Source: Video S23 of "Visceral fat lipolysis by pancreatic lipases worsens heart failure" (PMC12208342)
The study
The authors ask how enzymes leaked from an injured pancreas act on fat tissue. In the cell culture part they add purified enzymes to living fat cells or other cells and film them by confocal microscopy, with or without enzyme inhibitors.

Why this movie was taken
It is the inhibitor condition of the recombinant enzyme experiment. 3T3-L1 cells differentiated into adipocytes are pretreated with orlistat, a lipase inhibitor, and exposed to honeybee venom phospholipase A2 (HbPLA2) plus human pancreatic lipase fused to mCherry (PNLIPmCherry) with its cofactor colipase. One panel, merged channels over a grey bright-field image: green is LipidTOX, a neutral lipid stain marking lipid droplets; red is PNLIPmCherry, showing where the lipase is; magenta/purple is TO-PRO-3, a dye that enters cells whose membrane is permeabilised. 20x objective, one image every 3 min; the printed clock (hours:minutes) runs from 00:00 to 06:00. No scale bar is visible.

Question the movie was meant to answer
With the lipase inhibitor present, what happens over time to the cells' membrane integrity, their lipid droplets and the location of the lipase?

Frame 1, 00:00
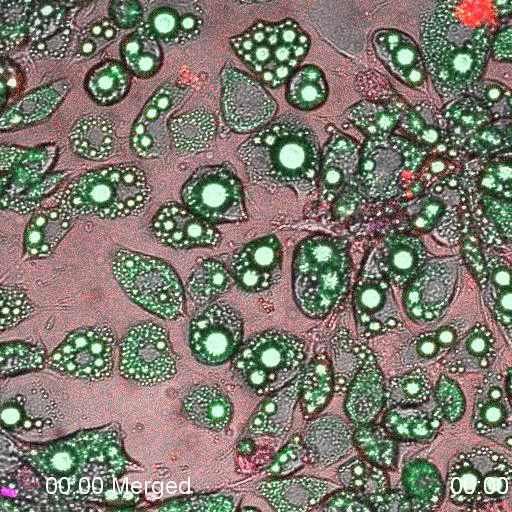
These 3T3-L1 adipocytes store triglyceride in droplets, each coated by a phospholipid monolayer and proteins. Normally their own lipases mobilise this fat under hormonal control, while the plasma membrane keeps secreted enzymes out. HbPLA2 cuts the sn-2 ester bond of phospholipids, producing lysophospholipids and fatty acids that can destabilise that membrane. A breach could let PNLIPmCherry reach the droplets, where colipase helps anchor it to the lipid surface. Orlistat covalently blocks the lipase's catalytic serine but should not directly stop the phospholipase, so the experiment can separate membrane damage and lipase entry from triglyceride hydrolysis.

At time zero the adipocytes look largely intact. LipidTOX marks sharply bounded droplets, some cells carrying many small ones around the nucleus and others one or a few large ones, a typical mix of maturation states. Almost all nuclei exclude TO-PRO-3; one bright patch at the field's edge and faint signal in a central clump probably mark cells or debris damaged beforehand. PNLIPmCherry forms a weak, grainy haze between the fat cells and is much lower over their interiors, with no clear rims on droplets, so most lipase appears to be still outside. Its few bright clusters are probably aggregates or enzyme stuck to debris or damaged cells.

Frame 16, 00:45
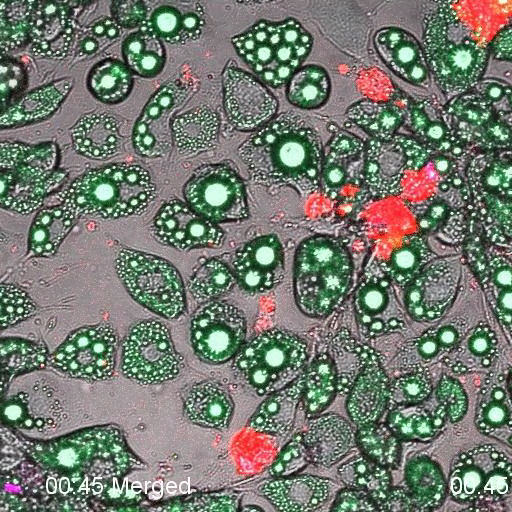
PNLIPmCherry is concentrating on a few damaged or lipid-rich bodies while the surrounding adipocytes still shut it out. Several grainy clumps and shrunken cell-like bodies, already abnormal at time zero, load strongly with lipase by 00:06. They brighten and spread until about 00:15, then change little. Some contain LipidTOX signal, so lipase is probably binding exposed lipid there, though protein aggregation could add to it. Orlistat occupies the catalytic site and need not prevent this interfacial binding, so accumulation here does not show that fat is being digested.

The extracellular haze fades more slowly, probably as these sites deplete soluble lipase, although bleaching could contribute.

Most adipocytes keep sharp outlines, TO-PRO-3-negative nuclei and their droplets, with no lipase rims. A small TO-PRO-3 focus emerging beside the central clump from about 00:24 suggests one newly permeable cell or exposed nucleic acid. HbPLA2 has therefore not yet caused widespread membrane failure.

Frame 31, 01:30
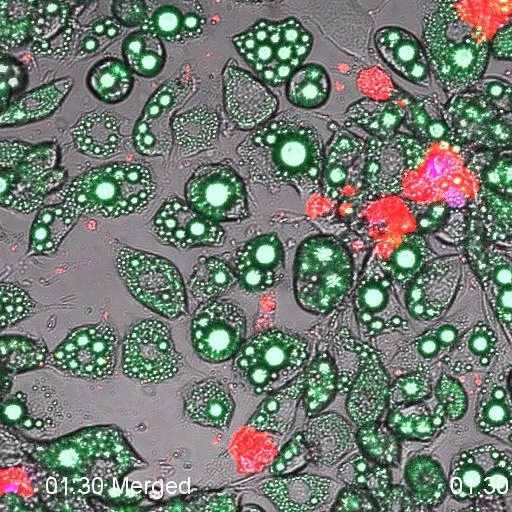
HbPLA2 is probably now breaching individual adipocytes, and PNLIPmCherry follows the membrane failure inward. Beside the central clump, the small TO-PRO-3 focus, probably the squeezed nucleus of a newly permeable cell, lies against a bright droplet. Lipase coats that droplet abruptly at 00:48, TO-PRO-3 spreads over it from 00:51, and its LipidTOX signal fades steadily until little is left by 01:24. The large dye patch is therefore partly a changed droplet, not only a nucleus. Some lipolysis may be escaping orlistat, with released fatty acids attracting the cationic dye, although stain displacement could look the same.

A neighbouring nucleus takes up dye faintly at about 01:00 and clearly by 01:06, its speckles probably the dense chromocenters typical of mouse nuclei. Lipase spreads over that cell only from about 01:15 to 01:24, so the small dye may pass early lesions before the much larger fusion protein can. Its coated droplets are still LipidTOX-positive, but only minutes have passed.

At the field's lower edge, the body that was already dye-positive loads with lipase by 01:00. Most other adipocytes still exclude both probes and keep their droplets, so failure remains local.

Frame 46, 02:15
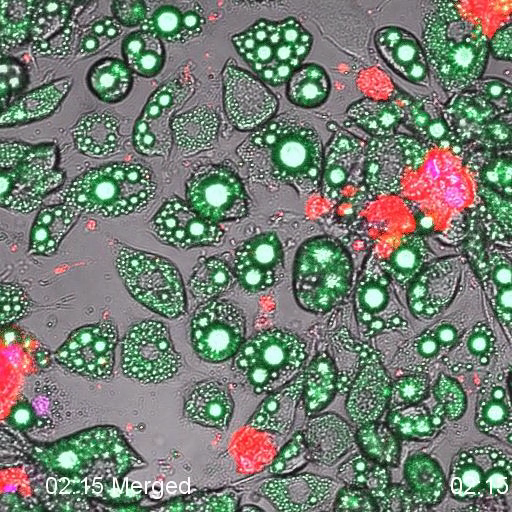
HbPLA2 damage is now probably reaching a second group of adipocytes at the left edge, well away from the central clump. Between 01:45 and 01:54 a cell-sized body there becomes densely loaded with PNLIPmCherry; most of it lies out of view, so its nucleus cannot be followed. The adjoining adipocyte's nucleus takes up TO-PRO-3 at about 01:54 to 02:00, and lipase spreads among its droplets by 02:06 to 02:15. Just below, a flat, lipid-poor cell becomes dye-positive over the same period but has not gained visible lipase, and its large droplet persists. This supports dye entry preceding lipase entry, although the loaded neighbour may also spill lipase. The lipid-poor cell may have smaller lesions or little exposed lipid to retain the enzyme.

At the central clump, lipase now surrounds both permeable nuclei. In the second of these cells, a droplet coated since about 01:15 gains TO-PRO-3 overlap from about 01:42, and its LipidTOX starts to fade, a slower repeat of the earlier droplet change. The newly coated left-edge droplets are still LipidTOX-bright, but too recently coated to show whether orlistat protects them. Most other cells still exclude dye and lipase, suggesting that membrane failure is staggered from cell to cell.

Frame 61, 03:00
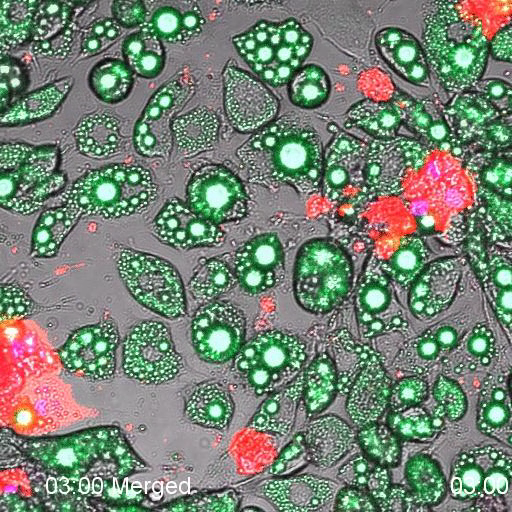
PNLIPmCherry is now invading the flat, lipid-poor cell at the left edge, supporting the idea that small lesions admit TO-PRO-3 before larger openings admit lipase. Its nucleus was dye-positive by about 02:00. Lipase appears at its border with the loaded adipocyte around 02:24, then sweeps across, filling most of the cell by 02:45 and its pointed tip by 03:00. A front this slow suggests that membranes or other cell structures bind the enzyme as it advances, with the neighbour perhaps supplying some of it. Little exposed lipid therefore does not prevent retention.

Lipase now surrounds this cell's large droplet, which stays LipidTOX-bright. The adipocyte above, filled about half an hour earlier, is further along: its smallest coated droplets have given way to irregular, granular remnants by about 02:48, and two medium ones gain TO-PRO-3 overlap by 02:51 to 02:57. Coating thus precedes droplet change by roughly half an hour, suggesting that orlistat may delay lipolysis rather than abolish it.

In the central clump, a third TO-PRO-3-positive nucleus appears abruptly at about 02:30, while the droplet beside it still lacks a complete lipase coat. Damage clusters around already failing cells, while most adipocytes exclude both probes.

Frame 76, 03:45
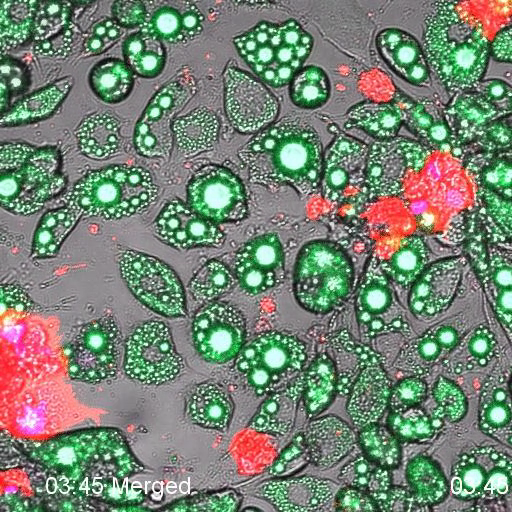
A third adipocyte at the left edge is now failing beside its lipase-filled neighbours. From about 03:15 to 03:24 the loaded adipocyte's PNLIPmCherry-rich margin bulges outward, probably as a bleb or spreading membrane, and by 03:30 lipase spots gather where it touches the next cell. That cell's nucleus shows faint TO-PRO-3 speckles from about 03:36 and clear signal by 03:42, before lipase fills its interior, again fitting dye entry first.

Its lipid reorganises at the same moment: the two largest droplets, still separate at 03:39, are replaced at 03:42 by one LipidTOX-bright droplet of about the size expected if they fused. Coalescence is likely, perhaps because HbPLA2 strips the phospholipid coat that keeps droplets apart; this pools fat without requiring hydrolysis.

In neighbours filled earlier, coated droplets are being lost. Two medium droplets in the loaded adipocyte turn TO-PRO-3-positive, deform and collapse into granular remnants by about 03:39. The flat cell's large droplet gains TO-PRO-3 overlap from about 03:27, some 40 minutes after coating, and LipidTOX then weakens. Slow lipolysis despite orlistat would explain this sequence, although stain displacement could contribute. Most other adipocytes remain intact.

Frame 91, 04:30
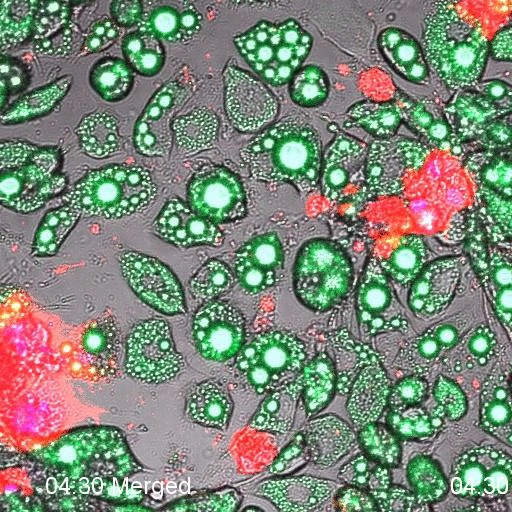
PNLIPmCherry is now entering the third left-edge adipocyte and attaching to its droplets one after another, beginning beside the lipase-filled neighbour. A droplet at the contact carries both lipase and LipidTOX by 04:00, more join by 04:15, and the double-labelled droplets reach the lower margin by 04:30. This order fits lipase entering locally and being captured at the lipid surface, probably with colipase. Its nucleus was already TO-PRO-3-positive, again supporting dye entry first. The large pooled droplet remains LipidTOX-bright and mostly free of lipase, so it says nothing yet about inhibition.

Droplets in the adipocyte above also become double-labelled from about 04:06. Elsewhere, one adipocyte near the upper left and one at the lower edge gather lipase specks along their margins, but show no visible TO-PRO-3 and keep their droplets. This is surface binding; it does not show that those cells have failed.

Droplets coated earlier continue to change. In the flat cell LipidTOX fades further within the TO-PRO-3 patch, the loaded adipocyte's last large droplet also dims, and a central-clump droplet coated around 03:48 gains TO-PRO-3 overlap by 04:30. Residual lipolysis is now the likeliest explanation, with stain displacement the alternative. Most adipocytes remain intact.

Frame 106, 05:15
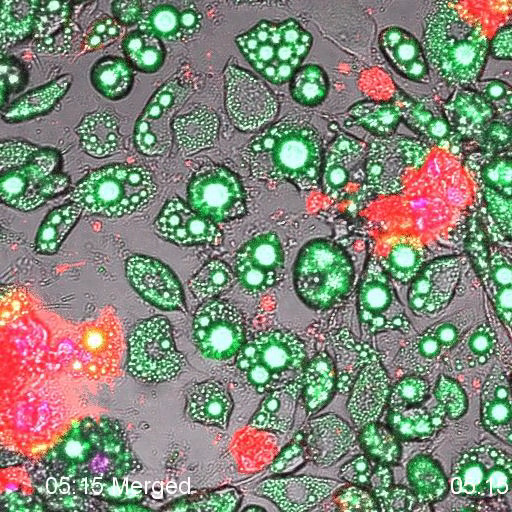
PNLIPmCherry now fills the third left-edge adipocyte, and HbPLA2 damage is probably spreading to a fourth below. In the third, lipase crosses the interior by 04:54 and coats the last large droplet between about 04:42 and 05:06; it becomes double-labelled and stays LipidTOX-bright, though it has only just been coated.

In the fourth, lipase already lines the contact with the flat cell and creeps along the upper margin by 04:48. Its nucleus takes up TO-PRO-3 faintly from about 04:45 to 04:48 and clearly by 05:00, as its smooth outline breaks up; droplets at the contact gain lipase by 05:15. Surface binding thus precedes dye entry, with most internal lipase last. An adipocyte beneath the central clump also gains lipase on its nearest small droplets from about 04:48, without visible dye. Failure is spreading between touching cells, while the unfilled adipocyte just across a narrow gap remains intact.

Earlier-coated droplets keep changing: the third cell's contact droplet gains TO-PRO-3 from about 04:42 and its LipidTOX weakens, and the central-clump droplet loses its bright LipidTOX by 04:54. Nuclear overlap alone explains this poorly; slow lipolysis, with fatty acids attracting the cationic dye, is likely, and stain displacement remains possible.

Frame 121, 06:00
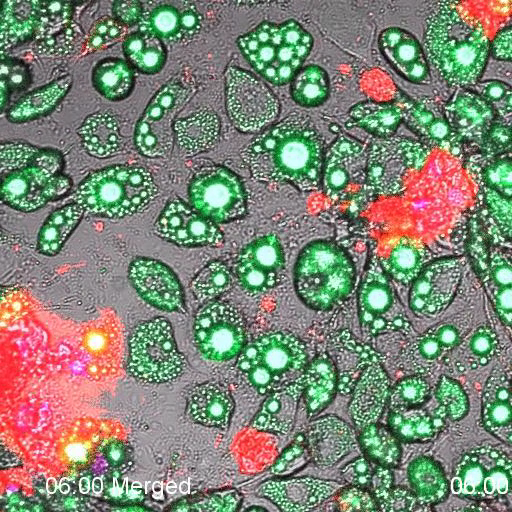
PNLIPmCherry is now advancing through the fourth left-edge adipocyte, about an hour after its nucleus became permeable to TO-PRO-3. Lipase gains ground slowly at the contact margin until about 05:36, then runs along the upper edge by 05:45. By 05:54 to 06:00 it covers most of the upper half and double-labels the largest droplet, while the part around the nucleus still lacks it. This graded filling fits a few local openings, with lipid surfaces capturing enzyme as it moves inward.

In the third cell, another coated droplet gains TO-PRO-3 and loses LipidTOX from about 05:24 to 05:45, roughly an hour after coating, yet its larger neighbour stays bright after a similar time. Coated droplets in the adipocyte above the loaded one also remain LipidTOX-bright. Droplets thus resist unequally, probably because lipolysis is slowed but not stopped, with stain displacement a weaker alternative.

At six hours, most adipocytes, including the one across the narrow gap, still exclude both probes and keep their droplets. Orlistat thus did not prevent local membrane failure, lipase entry or some droplet loss. In a companion field apparently filmed without it, lipase covers almost everything by this time, so orlistat probably limits both spread and fat loss.

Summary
HbPLA2 can weaken the adipocyte plasma membrane by cutting its phospholipids, while orlistat blocks PNLIPmCherry's catalytic serine but not necessarily its binding to lipid. At 00:00 most cells exclude TO-PRO-3 and lipase, which lies in a haze between them. By 00:15 lipase has gathered on debris and already damaged bodies. Membrane failure then appears locally: in the central clump from 00:24, with further nuclei at 01:00 and 02:30, and at the left edge from about 01:45, where four adjoining cells fail by 05:00 beside a loaded body at the field margin. In the cells that can be followed, the nucleus generally takes up TO-PRO-3 before lipase fills the interior, fitting lesions that first admit a small dye and later a large protein. Lipase then advances slowly and coats droplets. Many coated droplets later gain TO-PRO-3, deform or lose LipidTOX, usually half an hour to an hour after coating; others stay bright. At 06:00 most adipocytes still exclude both probes.

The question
Membrane integrity is lost in a minority of adipocytes, in local groups, while most remain intact at 06:00. Lipase moves from the medium onto damaged bodies, then into permeable cells and onto their droplets; lipase-rich area reaches only about 12% of the field. Droplets survive in intact cells. In failing cells they are not reliably preserved: those in the loaded adipocyte collapse by about 04:30, and the flat cell's large droplet fades from 03:27, while the third cell's pooled droplet and those in the uppermost left-edge cell remain at 06:00. A companion movie, apparently the same enzymes without orlistat, gives the contrast: lipase covers about half the field by 03:00 and 90% by 06:00, LipidTOX area falls from nearly 30% to 9%, and droplets typically turn TO-PRO-3-positive within minutes of lipase contact. Orlistat therefore allows entry and binding but probably slows fat loss and limits spread. This rests on single fields, and the companion's treatment is inferred.

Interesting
1. Failure advances between touching cells at the left edge, sparing a neighbour across a narrow gap until 06:00. Without orlistat the front appears to sweep the culture, so fatty acids from lipolysis may carry the damage, with lysophospholipids or concentrated enzyme as alternatives. The pattern is clear; the mechanism is a guess. Vary cell spacing, or add albumin to bind the lipids.

2. In the third left-edge cell, the two largest droplets become one at 03:42, as dye enters and before lipase fills it. HbPLA2 may strip the droplet coat: in protein-free droplets, phosphatidylcholine-rich monolayers resist fusion [PMC12692553]. Swelling or calcium entry may also drive it. I am fairly confident of coalescence, not of its cause. Compare HbPLA2 alone, catalytically dead HbPLA2 and a pore-forming toxin, with a labelled coat protein.

3. TO-PRO-3 is not only a nuclear damage marker here. Lipase-coated droplets gain it while losing LipidTOX (from 00:51, and repeatedly to 05:45). In the companion movie's separate channels, TO-PRO-3 fills LipidTOX-positive droplets as they deform. Fatty acids from lipolysis may bind the dye, so orlistat's block is probably incomplete. Confidence is moderate that the dye marks droplet change, lower for its chemistry. Test catalytically dead PNLIP, more orlistat and fatty acid assays, and count nuclei separately from droplets.

